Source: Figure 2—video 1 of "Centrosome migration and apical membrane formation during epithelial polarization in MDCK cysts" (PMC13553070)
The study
The authors grow MDCK (dog kidney epithelial) cells in 3D culture and follow single cells as they divide into two-cell cysts. They ask how centrosome position, the formation of the apical membrane and polarity proteins relate to one another, using live imaging, immunostaining, perturbations and different culture conditions.

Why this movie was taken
It is the basic live recording of an unperturbed cell dividing in Matrigel. The cell stably expresses PACT-mKO1 (magenta, centrosome marker) and EGFP-Gp135 (green, apical membrane protein, also carried on vesicles; overexpressed). DNA is labelled with SiR-DNA (blue). There is a single panel, a 3D view inside a gridded box, from spinning-disk confocal stacks with 0.5 µm z steps. There are 19 time points, 5 min apart, over 1.5 h; the file repeats frames. The printed clock is hours:minutes, from -00:15 to 01:15, with 0:00 at the first frame of anaphase onset. Scale bar 10 µm.

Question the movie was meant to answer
Where are the centrosomes and the Gp135 signal at each time around division, and do their positions change relative to the nuclei and to each other, and when?

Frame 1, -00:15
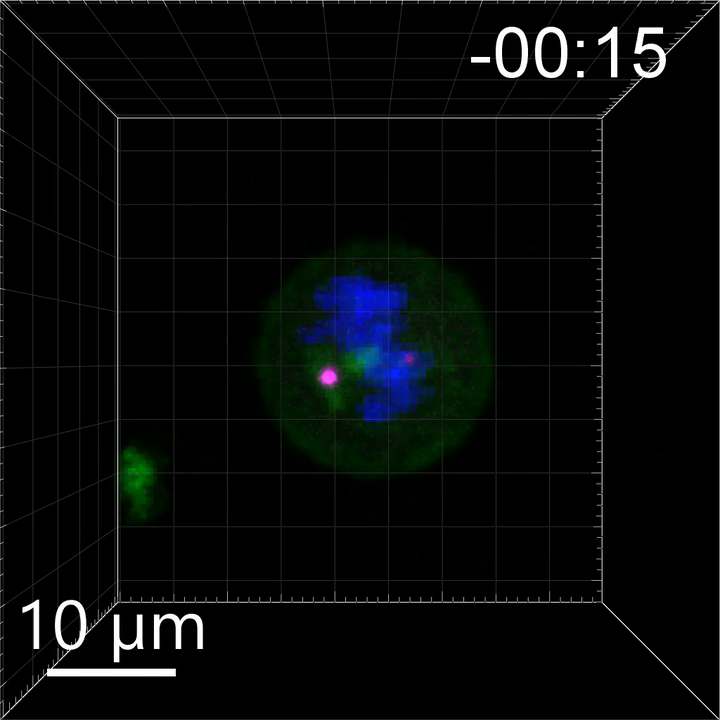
A single MDCK cell in Matrigel is preparing to divide and has no neighbour attached with which to share an apical surface. Known work on these cysts shows that Gp135 (podocalyxin), a sialomucin of the apical membrane, is taken up from the outer surface and carried on Rab11-type recycling vesicles to the new contact between daughters, where the lumen opens. Centrosomes organise the microtubules those vesicles travel on, so the experiment asks where the centrosomes and Gp135 go relative to the nuclei and to each other, and in what order.

The cell is now in mitosis, probably prometaphase: it is rounded to about 18 µm, and its DNA is condensed into a ragged, irregular mass, not yet a tidy plate. PACT marks two separated centrosomes, presumably the spindle poles, one bright beside the chromosomes and one faint where it overlaps them; the second may simply lie deeper, behind the DNA. Gp135 forms a weak, fairly even rim around the cell, so no apical domain is evident. Its brightest internal pool lies between the poles and beside the bright centrosome, probably vesicles gathered on spindle microtubules, though these are unlabelled and the projection could superimpose separate depths.

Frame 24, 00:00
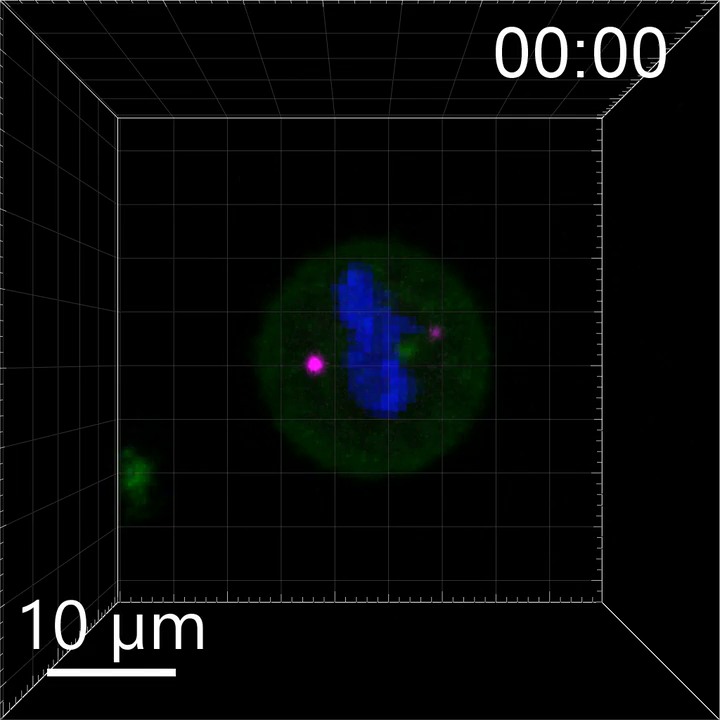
The cell has finished building its bipolar spindle and is at the metaphase-anaphase transition. The chromosomes have gathered from a ragged mass into a narrower band lying across the line between the centrosomes, as expected when kinetochore microtubules bring sister chromatids to the equator. The clock sets anaphase onset here, but two separated DNA sets cannot yet be resolved and no furrow has formed.

The centrosomes now flank the DNA, their projected separation having grown from about 6.5 to 10 µm through spindle elongation, rotation into the viewing plane, or both. This supports their identity as poles. The fainter one stays faint even clear of the chromosomes, so overlap with DNA does not explain its dimness; depth or unequal PACT loading might.

The large internal Gp135 pool first thinned, by -00:10, into a faint strip running from the brighter pole across the chromosomes, and has now faded to a small focus between the chromosomes and the fainter pole. The brighter pole has lost its Gp135 cloud. Vesicles probably spread along the spindle and dispersed, since the surface rim remains weak and even. Gp135 therefore marks no apical site yet, while the centrosomes remain at opposite poles.

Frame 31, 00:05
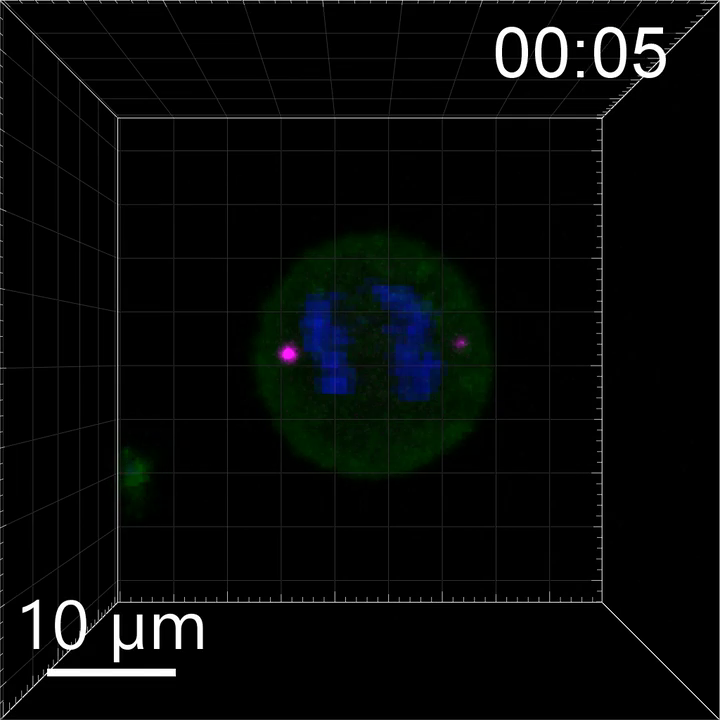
The cell is in mid-to-late anaphase: it has split its sister chromatids into two sets, now about 6.5 µm apart, each leading toward its own centrosome. The two usual mechanisms both probably contribute. Each DNA set lies closer to its pole than the metaphase band did (about 3 µm on the brighter centrosome's side and 4 µm on the fainter's, both from about 5), consistent with kinetochore microtubules shortening (anaphase A). The centrosomes have also moved apart, from about 10 to 13.5 µm, which fits spindle elongation (anaphase B), driven in other animal cells by midzone sliding and cortical dynein pulling. Some tilt into the viewing plane could add to these projected distances.

The centrosomes now sit about 2.5-3 µm from opposite cell edges, outside the DNA and far from the future daughter contact. The cell is still round, with no visible furrow. Gp135's small internal focus has gone and its surface signal remains weak and even, without enrichment at the midzone or around the poles, so chromosome segregation precedes any visible apical targeting.

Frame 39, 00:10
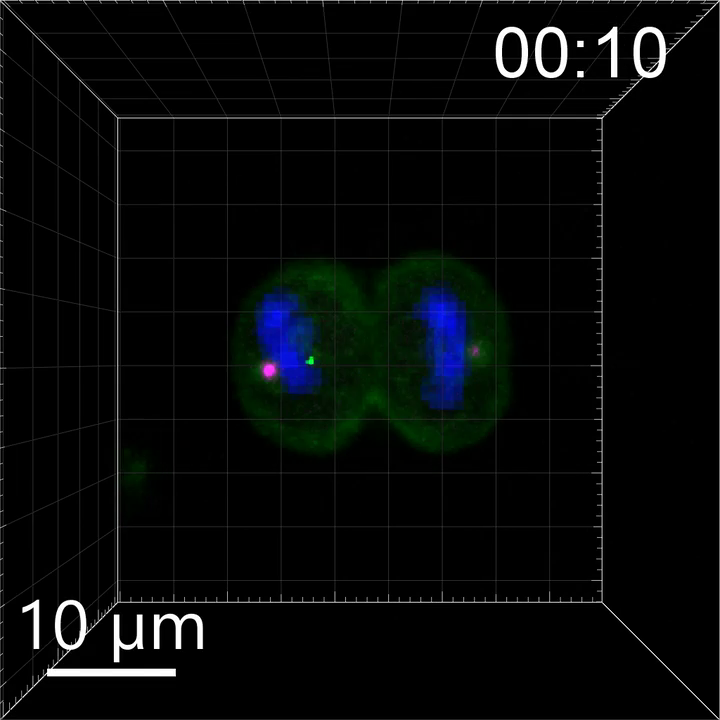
The cell has entered cytokinesis, with its chromosomes in late anaphase or telophase. A furrow has cut in from both sides at the equator, leaving two rounded daughters joined across about 7 µm in projection; whether this is an open bridge or already partly contact is unclear. RhoA-driven actomyosin contraction, known from other animal cells, is the likely cause.

The DNA sets are now about 12 µm apart and more compact, whereas the centrosomes have separated only from about 13.5 to 16 µm. The chromosomes have therefore closed on their poles while the whole cell lengthened to about 21-22 µm. Both centrosomes still lie on the outer side of the DNA, away from the future contact.

Gp135 has begun to gather around both centrosomes, as a small cloud at each pole where there was none in anaphase, so this collection starts while the poles still point away from the contact. These are probably endosomal vesicles drawn to the centrosomes. A fainter haze lies over the contact-facing side of the DNA in the brighter centrosome's daughter; the tiny, sharp-edged speck beside it is probably detector noise. Slight brightening at one furrow edge may simply be overlapping membranes, so no apical site is established yet.

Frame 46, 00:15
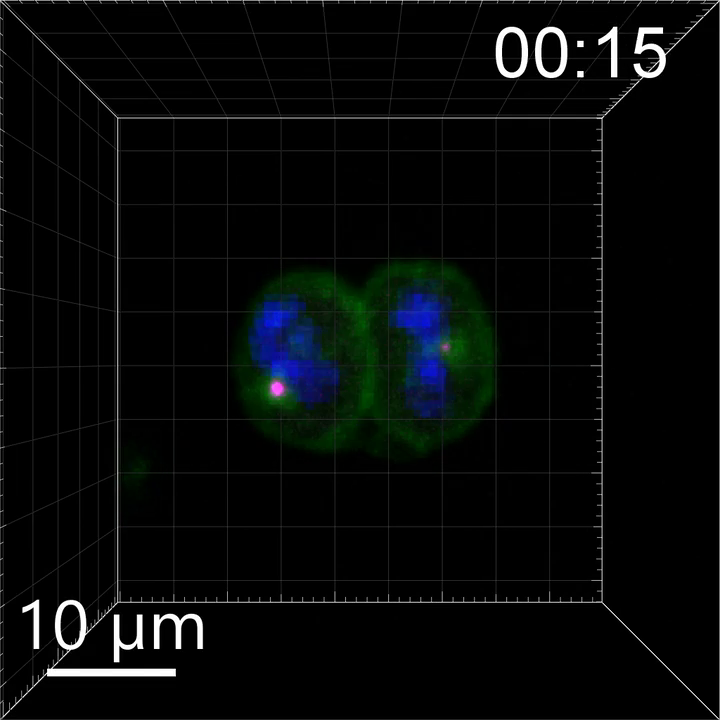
The daughters are completing cytokinesis and pressing together, so the furrow has become a broad, nearly straight interface about 9-10 µm long in projection. Their pair has shortened by about 1 µm, and their DNA sets have drawn from about 12 to 10.5 µm apart. Spindle disassembly and cadherin adhesion could both allow this, though neither is labelled.

The centrosomes have reversed their outward course, closing from about 16 to 13.5 µm, more than the DNA has. The fainter one has moved inward from its outer cortex and now sits in a dip in the chromatin; the brighter one has slid along its DNA's edge. Both remain on the outer side, or flank, of the DNA, so neither has reached the contact.

The Gp135 cloud around each centrosome has grown several-fold in area and brightened, at about the same rate in both daughters, probably as dynein gathers recycling endosomes along microtubules. Gp135's modest brightening along the interface could simply be two apposed membranes, so apical delivery is not yet shown.

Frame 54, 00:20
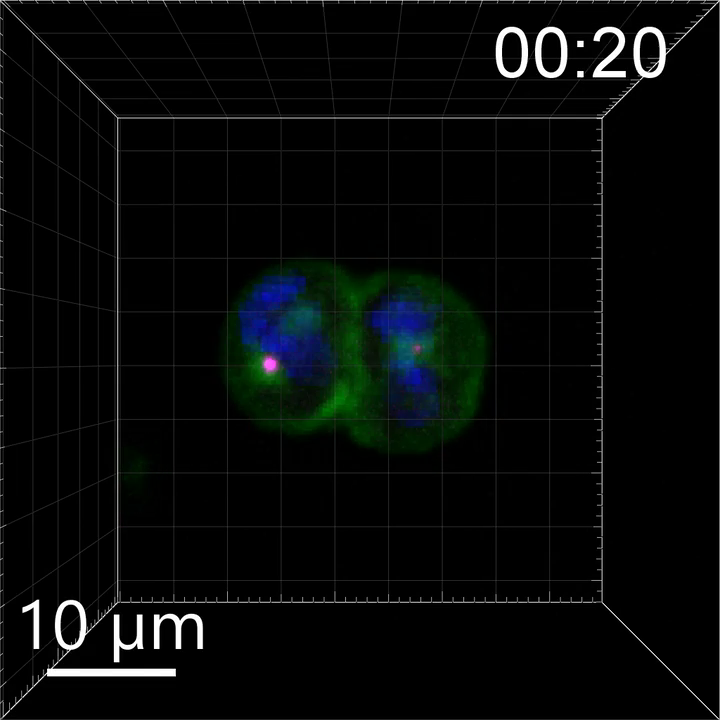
The daughters' centrosomes are still moving inward, now at least partly independently of the DNA. They have closed from about 13.5 to 11.5 µm, while the DNA sets stay roughly 10 µm apart. The fainter centrosome does most of this, going from about 4 to 5.5 µm from its outer cortex and into a gap between two DNA lobes, taking its Gp135 cloud along. It may be passing beside the reforming nucleus, though depth is hidden. The brighter one stays at its DNA's flank, mostly shifting as the pair turns slightly. The DNA is dimmer and more diffuse, consistent with decondensation.

In the brighter centrosome's daughter, a second Gp135 patch has strengthened on the contact-facing side of the DNA, about 4.5 µm from the centrosome, so probably not all Gp135 vesicles are gathered there. Gp135 has also brightened along the contact, most at one edge. This could be early delivery, but folded or obliquely viewed membranes remain possible, and no single central apical site has formed.

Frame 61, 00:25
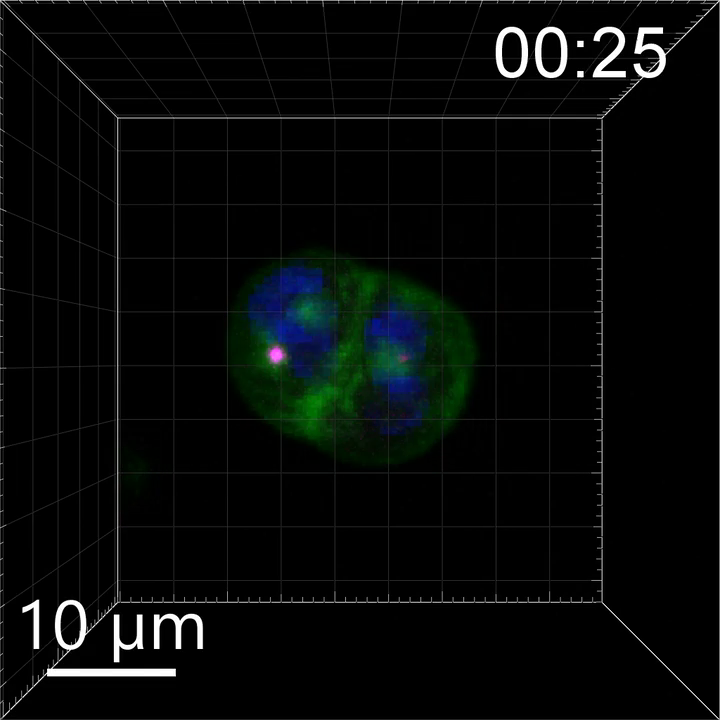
The daughters are compacting into one rounded pair, probably as new cadherin junctions spread and cortical tension at the contact falls, though neither is labelled. Their furrow clefts have largely smoothed out, and the contact has lengthened from about 10.5 to 14 µm in projection while the DNA sets have drawn together from about 10 to 9 µm.

The centrosomes have closed from about 11.5 to 10 µm, but this step mostly follows the cells and nuclei drawing together. The brighter one stays about 3.5 µm from its outer cortex, on its nucleus's outer flank, and the fainter one remains between its DNA lobes. Neither has reached the contact.

Gp135 in the fainter centrosome's daughter now lies mainly on that centrosome's contact-facing side. In the other daughter, the cloud around the centrosome has shrunk while the separate patch over the DNA persists. Gp135 along the contact is patchy and still strongest toward one edge, broader than before. This may be delivery or a tilted, folded interface, but still not a single central apical site.

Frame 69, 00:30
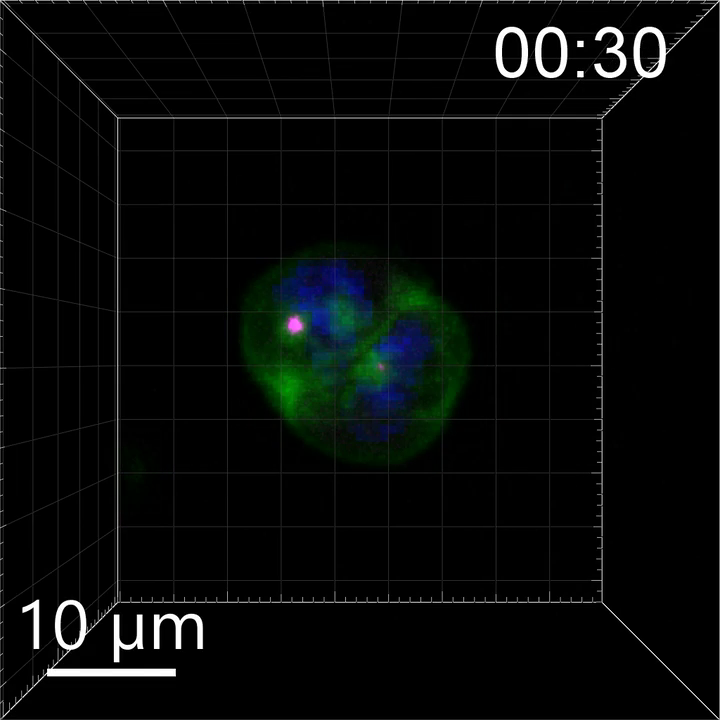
The daughters are turning and packing together while the fainter centrosome pulls ahead in the move toward the contact. It has left the gap between its DNA lobes for the nucleus's contact-facing edge, now about 2 µm from the interface (previously about 4) and about 8 µm from its outer cortex. The brighter one still lags on its nucleus's flank, about 4 µm from the cortex. Their separation fell from about 10 to 7.5 µm while the DNA sets only closed from about 9 to 8 µm, so rotation or nuclear approach alone is unlikely to explain this. Dynein pulling along microtubules anchored at the contact is a plausible driver.

Gp135's cloud around the fainter centrosome now fills the space up to the contact, probably vesicles arriving with it. The other daughter keeps its separate patch. The contact now appears as a thin line without a bright centre, so its earlier breadth was probably partly tilt. The brightest surface Gp135 lies peripherally, so no central apical site is evident.

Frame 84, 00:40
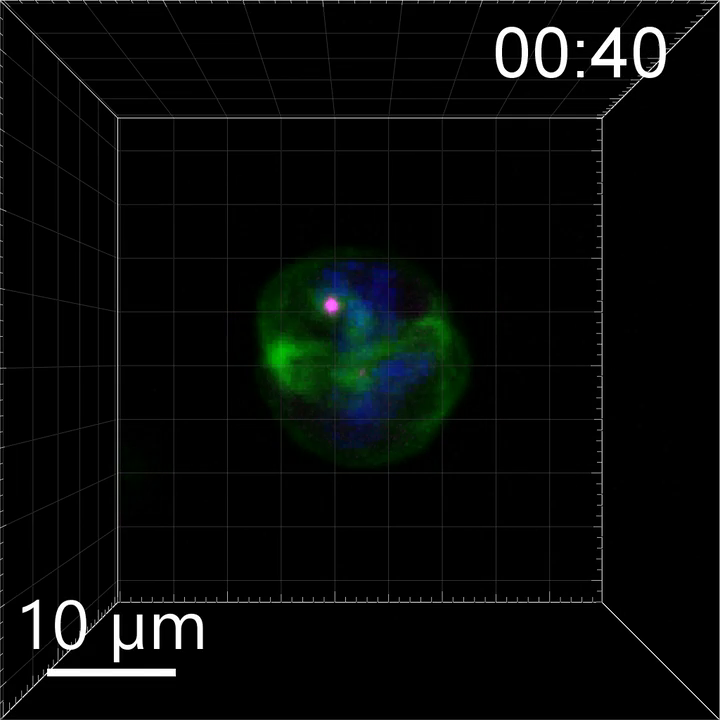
The daughters have packed into a nearly round two-cell pair (about 18 by 16.5 µm) that turns as a unit, and Gp135 is becoming more concentrated around their shared contact. The nuclei and the line between the centrosomes swing the same way by about 30-40°; the 00:35 image is identical to the 00:30 one, so the pace of this turn is uncertain.

Gp135 now forms a broad band at the contact, merging with the cloud beside the fainter centrosome and joining brighter areas at both contact edges. In the other daughter, the separate Gp135 patch now stretches from beside the brighter centrosome toward the contact. Recycling vesicles are probably collecting there, but because the pair has turned, a tilted interface could also broaden the band. The brightest signal is still at one edge, so a single central apical site is not established.

The fainter centrosome stays on its nucleus's contact-facing side, about 1-1.5 µm from the interface. The brighter one still sits on its nucleus's flank, though its projected distance from the contact fell from about 5 to 3.5 µm. The centrosomes closed from about 7.5 to 6 µm and the DNA sets from about 8 to 7 µm, so turning and nuclear approach may explain much of this step.

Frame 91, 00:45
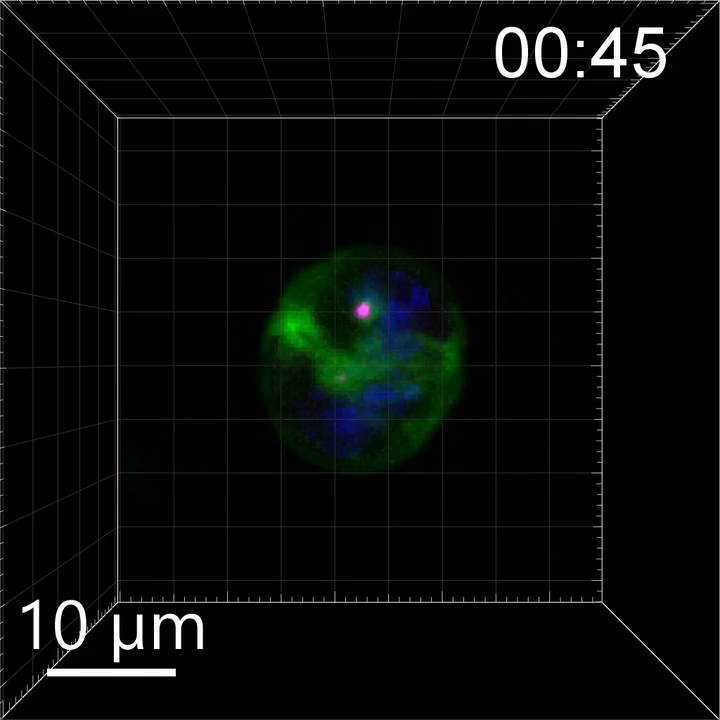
The two daughters mostly turn together over this interval, while Gp135 settles into a more continuous band along their contact. The nuclei, the bright Gp135 edge and the line between the centrosomes all swing the same way, roughly 30-40°. MDCK cysts can rotate collectively in Matrigel (PMC12714399), so much of the apparent centrosome movement is probably whole-pair rotation. The centrosomes remain about 5.5 µm apart, and the DNA sets close little if at all.

The fainter centrosome now sits within the Gp135 band, at or beside the contact and off its nucleus. The brighter one stays on its nucleus's flank, still short of the contact.

Gp135's formerly broad, split wedge at the brightest edge is now a tighter strand running into the cloud around the fainter centrosome. Turning the interface closer to edge-on could sharpen it, so this need not mean new delivery. If it is a real pool, vesicles are probably gathering between that centrosome and the contact, but the peak remains peripheral, with no single central apical site or visible lumen.

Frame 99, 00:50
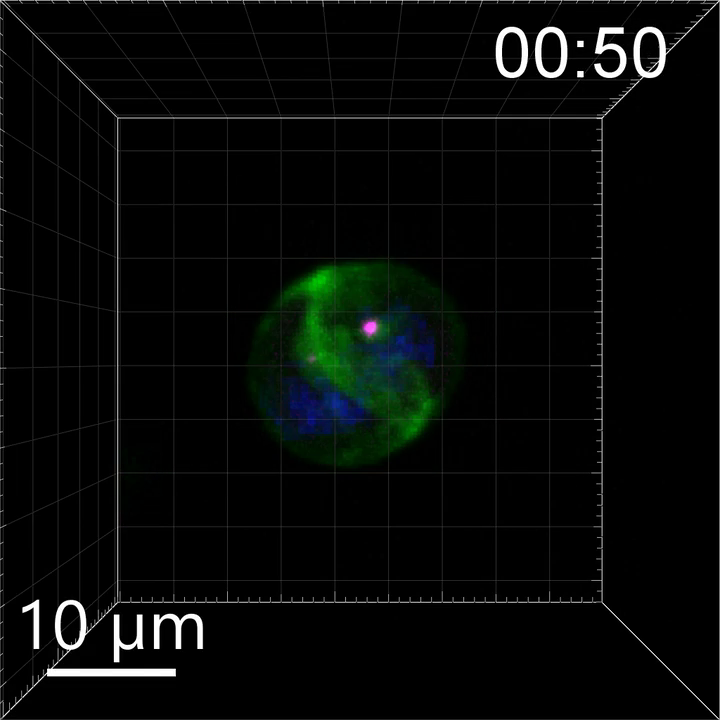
The daughters keep turning as one unit, and Gp135 stays with their shared contact as they turn. The nuclei, centrosome line and brightest Gp135 edge all swing the same way, by roughly 35-45°, while the centrosomes remain about 5 µm apart, so this step is mainly rotation, with little further convergence.

The contact now appears more edge-on, as a continuous, curved Gp135 band between the nuclei, thin near the brightest edge and broader in the middle. Its persistence through the turn supports a real contact-associated pool, probably apposed membranes plus nearby vesicles. The fainter centrosome lies along the band's border on its own daughter's side, so its apparent position inside the band earlier was probably partly overlap. The brighter centrosome still sits mainly beside its nucleus, less than 1 µm past level with the nucleus's centre and about 3-4 µm short of the band, with diffuse Gp135 filling the gap.

Gp135 is still brightest at the contact's edges, so there is no single central apical site or visible lumen.

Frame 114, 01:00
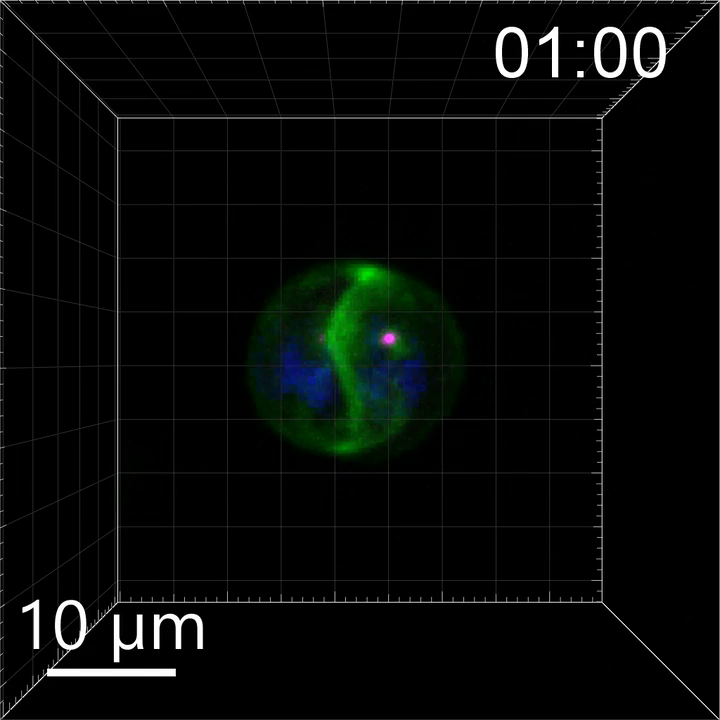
The daughters are still turning as one pair, and Gp135 now sits mainly in a single, well-defined band at their contact. The nuclei, centrosome line and contact have all swung the same way by about 30-35°, while the centrosomes stay about 5 µm apart, so this is again rotation without further convergence. The 00:55 image is identical to the 00:50 one, so the pair did not necessarily pause.

The contact now looks close to edge-on, bowing toward the fainter centrosome's daughter, perhaps through unequal cortical tension or pressure. Diffuse Gp135 between the brighter centrosome and the band has thinned, though that centrosome keeps a small cloud of its own. Vesicles may have moved to the contact, but losing the overlap from a tilted interface would also clear this space.

The band is thickest roughly level with the two centrosomes: the fainter lies at its border, while the brighter remains about 3 µm away, at its nucleus's edge. This could be an emerging apical site near the centrosomes, reached unequally. However, Gp135 still peaks at one peripheral edge and spans the whole contact, with no visible lumen.

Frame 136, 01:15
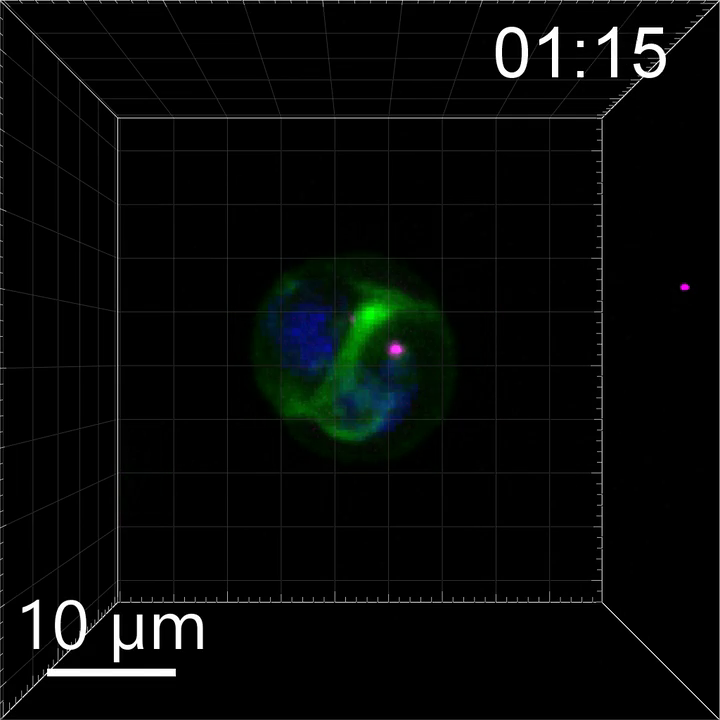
The daughters are now concentrating Gp135 at one part of their contact, close to both centrosomes. This is the strongest sign so far of an apical membrane initiation site. The peak has left the pair's outer edge: Gp135 first brightened along the stretch of contact beside the fainter centrosome, then condensed into a compact patch a few micrometres inside the rim. Meanwhile the cloud around the brighter centrosome has largely gone, and the matrix-facing surface has dimmed by about a quarter while the pair's total Gp135 signal fell only about 10%. Gp135 is therefore probably being cleared from the surface and delivered to the contact, as apical proteins are in other MDCK doublets (PMC11609601), although both ends of the contact now fork, so tilted, overlapping membranes could add brightness.

The pair turned again by roughly 35-40°, but the centrosomes also closed from about 5 to 4 µm while the nuclei stayed about 7 µm apart. The brighter one has moved from level with its nucleus's centre to about 1.5 µm on the contact-facing side, so convergence has probably resumed. The fainter centrosome lies about 1.5 µm from the patch's centre, and the brighter one about 3.5 µm away, on its own side. The centrosomes therefore begin to reorient before Gp135 focuses there, but this order alone does not prove they direct it. No lumen is visible.

